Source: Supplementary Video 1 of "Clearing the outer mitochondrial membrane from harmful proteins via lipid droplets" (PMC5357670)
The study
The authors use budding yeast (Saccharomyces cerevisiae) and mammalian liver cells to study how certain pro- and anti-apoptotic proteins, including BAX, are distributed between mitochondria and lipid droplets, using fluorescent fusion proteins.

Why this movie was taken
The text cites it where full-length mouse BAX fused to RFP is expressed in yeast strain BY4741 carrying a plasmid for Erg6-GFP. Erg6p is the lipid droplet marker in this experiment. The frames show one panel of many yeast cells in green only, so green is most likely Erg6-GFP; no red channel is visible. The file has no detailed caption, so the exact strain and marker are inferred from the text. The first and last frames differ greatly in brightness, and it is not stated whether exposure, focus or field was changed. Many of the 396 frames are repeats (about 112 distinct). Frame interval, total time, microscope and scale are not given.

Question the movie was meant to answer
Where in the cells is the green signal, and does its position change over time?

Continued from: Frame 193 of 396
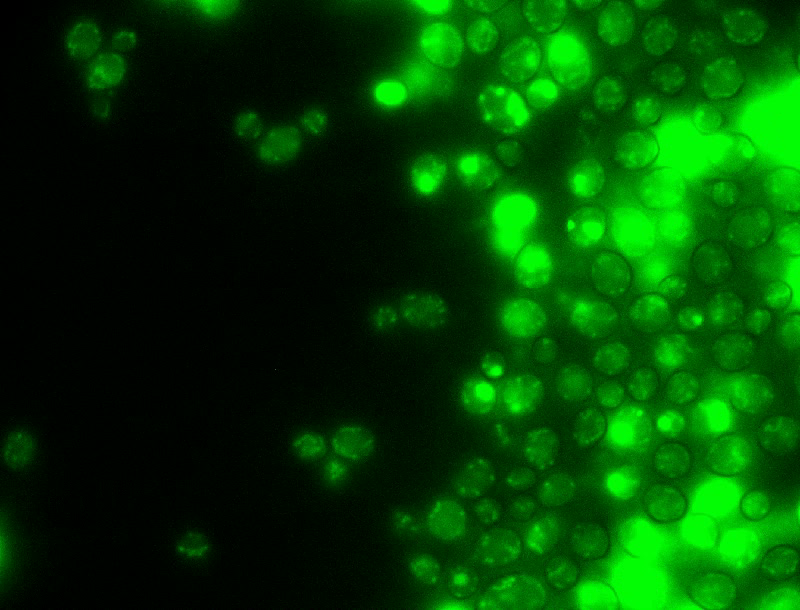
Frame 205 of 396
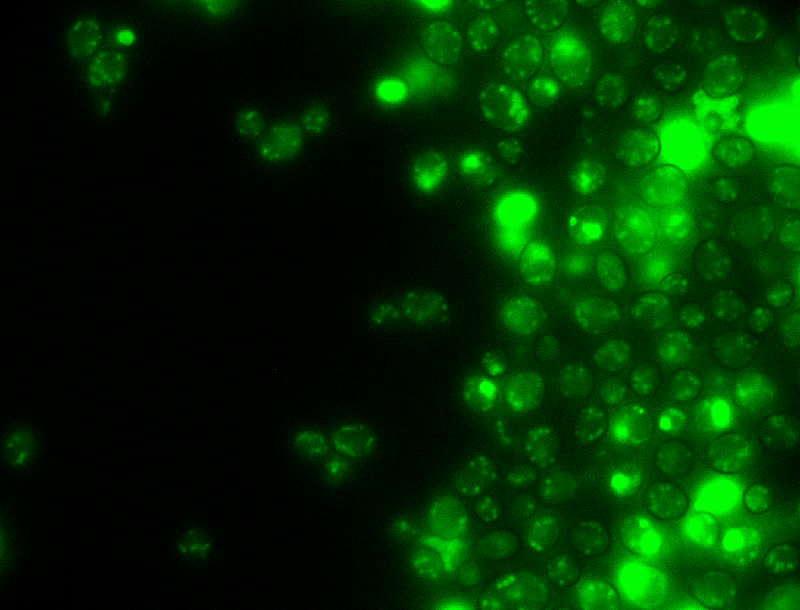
Two bright, concave-edged bodies appear abruptly, moulded into spaces between round cells. The lower one fills a gap that was dark one image earlier, becoming nearly four times brighter while the cell directly above it hardly changes and most neighbours keep their places. The upper one spreads around a small round cell beside the bright pair; one part of the pair's saturated area dims in the same step. A cell that has just collapsed and been squeezed by its neighbours, or contents released by lysis, could do this; a bright cell from another depth is possible too. BAX toxicity or the stronger light could cause death, but nothing here tests either.

Erg6-GFP in several crowded cells that had looked uniformly filled proves to lie in discrete bodies, probably droplets: two glowing neighbours resolve into several puncta each over a fainter interior. Much of their broad glow was therefore probably out-of-focus light. Isolated cells also dim by roughly a tenth to a quarter, so bleaching probably contributes alongside a focal shift.

One small cell in an isolated group does the opposite, going from faint puncta to an intense, compact body while its neighbours stay dim. Droplet clustering or an injured, shrunken cell could explain it, though one step cannot separate these from a depth change.

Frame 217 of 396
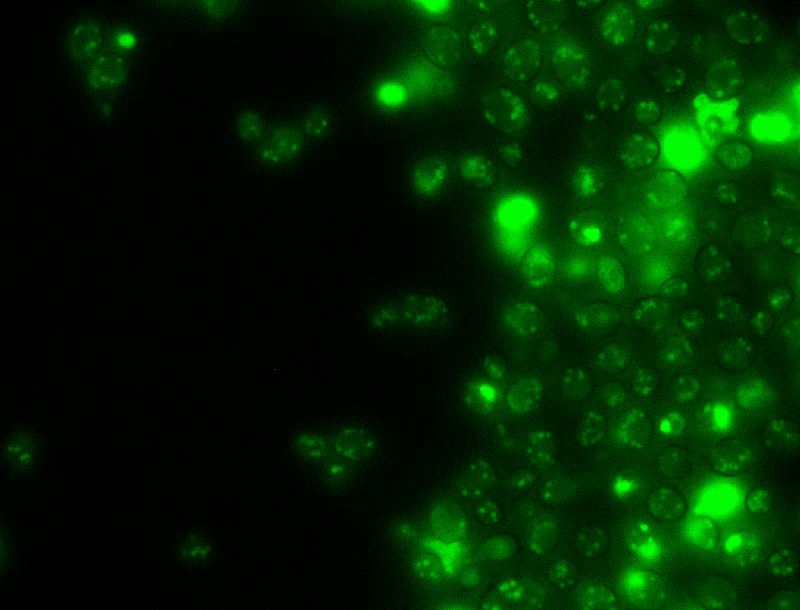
Erg6-GFP in more of the crowded cells proves to lie in small, scattered puncta, probably droplets beneath the cell surface: after a stretch with no visible change, one step replaces the broad glow of an upper cell with many dots. Its lower-left neighbour loses an intense, lobed body and shows dots instead, and a saturated bottom cell shrinks to a compact spot. Puncta spread across the cell face, with many outlines softer, suggest that focus has moved nearer the top or bottom of these cells, where droplets lie beside cortical ER. Droplet dispersal in so many cells at once is unlikely.

Both concave-edged bodies brighten as most cells dim, so bleaching or lower exposure alone cannot explain the step. The upper one now has crisp lobes around a darker, round centre. Such sharp boundaries favour a collapsed or squeezed cell over freely leaking contents, weakening my lysis suggestion. Whether it is dead, or BAX is involved, remains unknown.

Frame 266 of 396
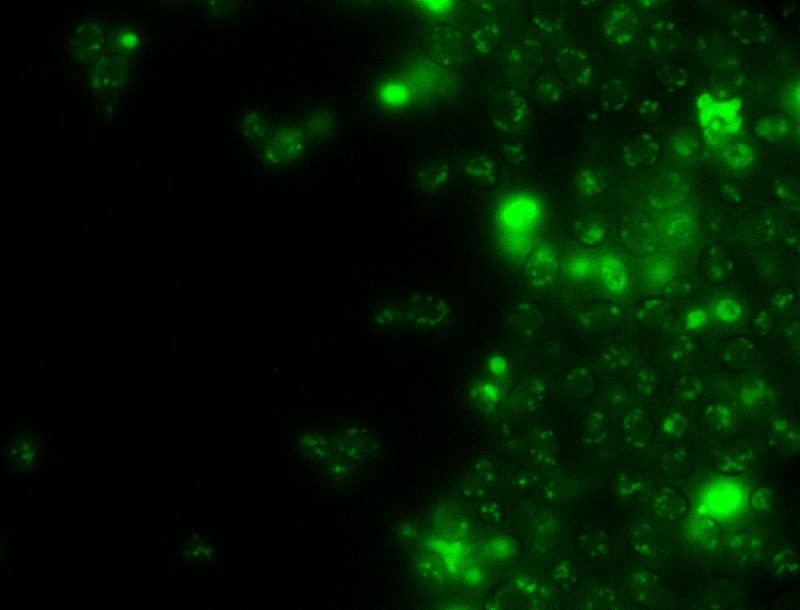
Individual cells gain and lose a bright signal independently of their neighbours, against a general stepwise dimming to about two thirds that fits bleaching. The saturated cell beside the upper concave-edged body fades over successive steps to a faint glow, much faster than the field, and the one across from it passes through two patches to dim puncta. Several lower cells lose intense bodies and show scattered puncta. Meanwhile, two small neighbouring cells that held only puncta fill with glow around darker interiors, about doubling in brightness, and a small cell at the crowd's edge brightens similarly.

Most droplet-like puncta otherwise keep their places: in several isolated and upper-cluster cells, much the same dots recur image after image, unlike the frequent rearrangement before the brightness jump. Shorter intervals, or droplets moving less, could explain this.

Focus alone fits the cell-to-cell changes poorly because nearby cells keep their outlines and puncta roughly sharp, and opposite changes mean uniform bleaching is not enough. Earlier notes therefore probably leaned too heavily on depth to explain sudden brightening.

Injured or dying cells could become more fluorescent, then dim through bleaching or leakage; altered Erg6-GFP distribution is another possibility. Light damage or BAX could contribute, but no death marker tests this. The concave-edged bodies persist, arguing against rapid emptying there.

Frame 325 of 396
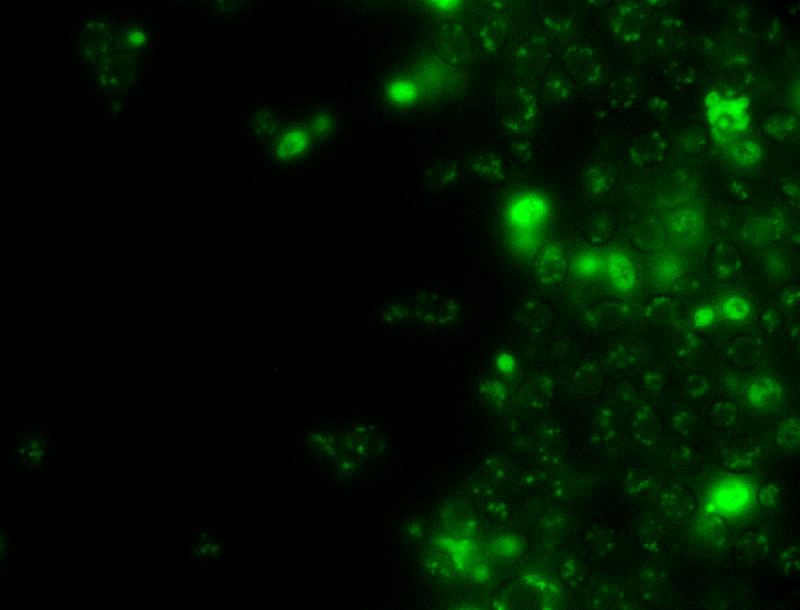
Erg6-GFP signal rises in individual cells independently of focus. In the isolated trio, the largest cell and its small neighbour, possibly mother and bud, brighten over several images, not in one: their puncta first lose definition in a spreading glow, and both become intensely and broadly bright when focus moves through them. The third stays dim. Focus briefly shifts and then returns; nearby droplet patterns come back, yet the larger cell stays about half again brighter than at the start while the third has dimmed. The newly filled cell at the crowd's edge also stays bright. Other cells dim, including one in the middle of the crowd that loses its bright patch. A change spreading through the whole cell over several images suggests altered physiology or Erg6-GFP distribution; injury is possible, but nothing tests it.

During the excursion, probably nearer mid-cell, puncta line the periphery of many cells around darker interiors. This strengthens the case for small droplets beside cortical ER, though vacuoles could also push them outward. Several intense bodies resolve into whole, smooth-edged glowing cells, some with dark interiors, so the compact body earlier seen in a small isolated cell was probably that entire cell, not clustered droplets.

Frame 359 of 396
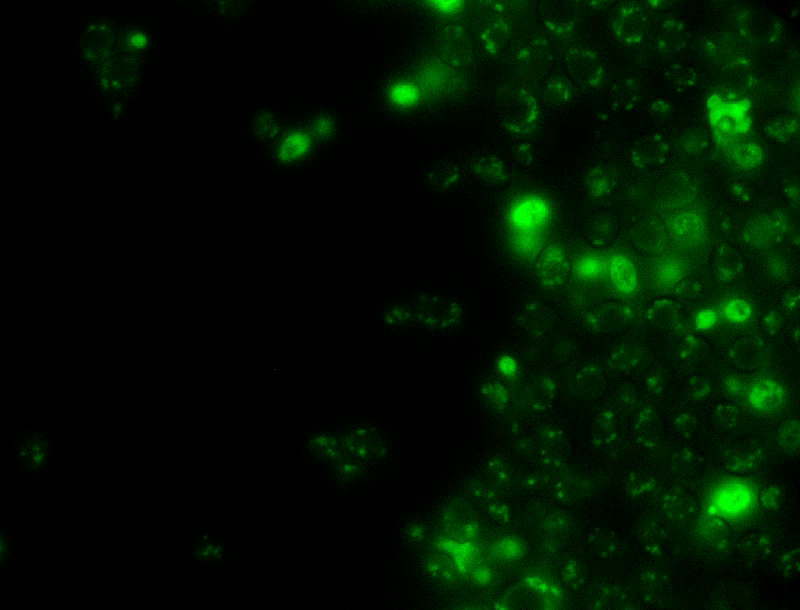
Most Erg6-GFP-marked droplets keep their arrangement within their cells over this interval. Focus again moves to what is probably mid-cell and then nearly returns, and the puncta come back in similar patterns, as in the elongated isolated pair and the isolated group below it. Such reversibility fits a change of viewing depth, not droplets dispersing and re-forming. Small displacements could still be missed, and without a frame interval this does not show that droplets are anchored.

At mid-cell, puncta and short arcs again border darker interiors in many crowded cells, supporting a peripheral droplet pool, probably along cortical ER, with vacuoles perhaps filling the centres. The brightest cells become smooth ovals, some with internal dark areas, so their glow belongs to whole cells.

No cell goes abruptly from dim to bright, but one already glowing cell in the lower part of the crowd, with dark internal areas probably vacuolar, brightens further, by about a quarter between the similar views at the start and end, and its small neighbour brightens with it. Bleaching cannot do that. The other glowing cells and the upper concave-edged body persist; whether any of them are injured, or BAX is involved, remains untested.

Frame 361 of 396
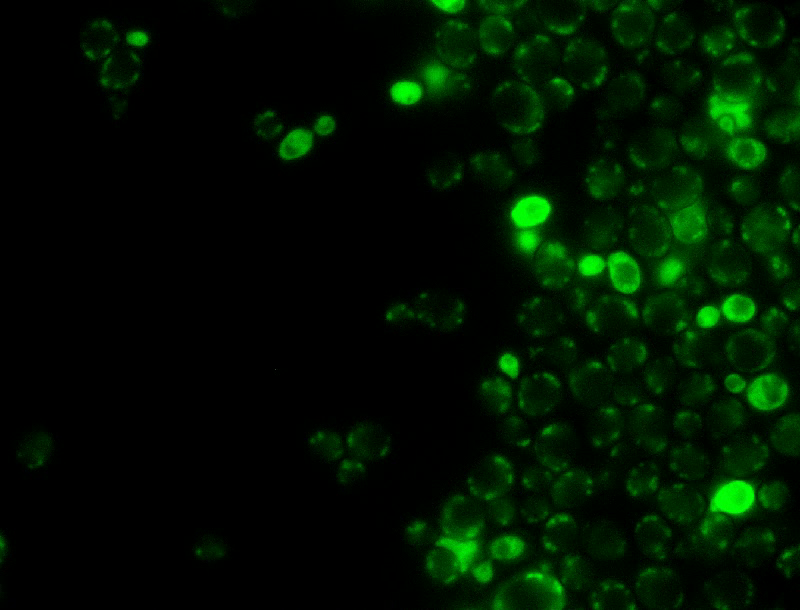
Erg6-GFP-marked droplets keep a mostly peripheral arrangement. As focus again moves to what is probably mid-cell, puncta scattered across many cell faces give way to dots and short arcs just inside crisp, round outlines. That is the expected cross-section of droplets beside cortical ER, with vacuoles probably filling many of the dim centres. Closely similar arcs appeared in earlier mid-cell views, with the scattered dots returning in between, so this is a new viewing depth, not droplet migration.

The brightest cells hold a different distribution: several carry signal in a thick layer around a smooth, rounded, dimmer interior, probably cytoplasm around a vacuole, while smaller ones look filled throughout. Excess Erg6-GFP spread through ER, or fluorescence changed by injury, could do this. Several small bright cells adjoin larger bright ones, possibly buds sharing their mothers' state.

One moderately bright crowded cell now has concave sides fitted against its round neighbours, supporting squeezing, rather than leakage, for the concave-edged bodies. No cell clearly switches state.

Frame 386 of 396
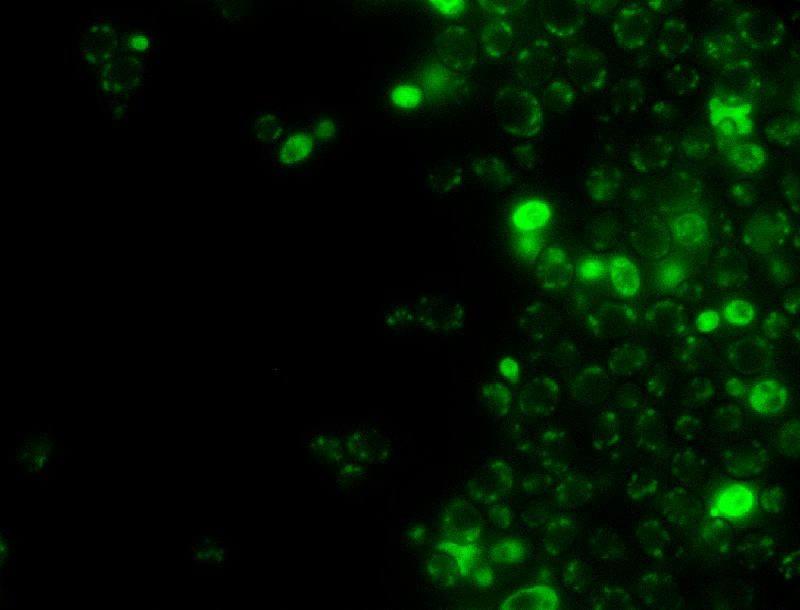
Erg6-GFP-marked droplets are again seen away from mid-cell: after a stretch with no visible change, one step replaces many peripheral arcs with small puncta scattered across the cell faces. The field shifts slightly as a whole and similar views have come and gone before, so a new viewing depth fits better than droplets leaving the cell edge.

The bright cells now reveal internal structure. Several that were rimmed around a dim centre, including one below the upper concave-edged body, look patchy across more of their face. If the centre is a vacuole, a plane nearer the cell surface would pass through the cytoplasm covering it, as seen here. The mottling suggests that Erg6-GFP there is partly on membranes or droplets, rather than evenly dissolved, though which is unclear.

Many cells dim, but the upper concave-edged body stays intense with crisp lobes, so uniform bleaching is not enough to explain the step. No cell clearly switches state, and BAX involvement remains untested.

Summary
These yeast store neutral lipid in ER-derived droplets, whose surface Erg6-GFP most likely marks. The movie holds 33 distinct images, each shown for 12 frames; no interval is given, so times are frame numbers. Signal rose smoothly in nearly all labelled cells to about frame 85, then levelled; shared accumulation of Erg6-GFP and changing exposure cannot be separated. A bud emerged on the bright upper-cluster mother by frame 74 and widened by about 40% between frames 85 and 193, so at least this cell was alive and growing and images were probably minutes apart. In this first half, droplet bodies were rearranged, blurred or sharpened at nearly every image.

At frame 193 the image brightened abruptly, probably from exposure or gain, revealing dim puncta in nearly every cell. Signal then decayed smoothly to frame 386, as expected of bleaching. Two concave-edged bodies appeared between frames 193 and 205, one in a previously dark gap, and persisted. Some very bright cells faded by frame 266, while others filled with glow over several images. Most puncta now kept their places. No droplet fusion or transfer to a bud was established.

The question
Location is fairly clear: the signal forms discrete puncta, larger compact bodies early on (frames 97 and 157), and a diffuse pool. In mid-cell views (frames 301, 337 and 361) dots and arcs line the cell periphery, fitting droplets beside cortical ER. A minority of cells glow throughout. Calling the puncta droplets relies on the inferred Erg6-GFP label.

Movement differs between the two halves. From frames 73 to 181, neighbouring images share only part of their droplet pattern, and the resemblance falls steadily with separation, even when sharp focus returns. Changing depth alone would not do this, so droplets, cells or both probably moved, although no droplet can be followed. From about frame 217 on, the same patterns return whenever a similar depth returns, so most droplets stayed nearly in place. The movie shows nothing about BAX location, mitochondria or BAX–droplet association.

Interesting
1. Droplets appear restless while a bud grows, then nearly still after the brightness jump, when that bud shows little further growth. Shorter intervals would explain this simply. Stronger light could also do it: cumulative excitation light slows yeast growth above a threshold [PMC7718758], and energy-depleted yeast show reduced organelle mobility [PMC4850707]. I am fairly confident of the contrast, but not its cause. Fixed-interval z-stacks at low and high light, with droplet tracking and bud measurements, would test it.

2. Some cells develop a whole-cell glow while neighbours keep dim puncta, including two of an isolated trio from about frame 265 to 301. Injury, altered Erg6-GFP distribution or autofluorescence could cause this. The gradual brightening is clear; the cause is a guess. Time-lapse with a death dye, comparing cells with and without BAX and untagged controls, would test it.

3. Concave-edged bodies filled spaces between round cells in one image step, as the brightest pair began to lose signal. They may be collapsed cells squeezed by neighbours, or released contents trapped between them. The sudden appearance is clear; death is a guess. Cell-wall and viability stains with z-stacks would separate these.

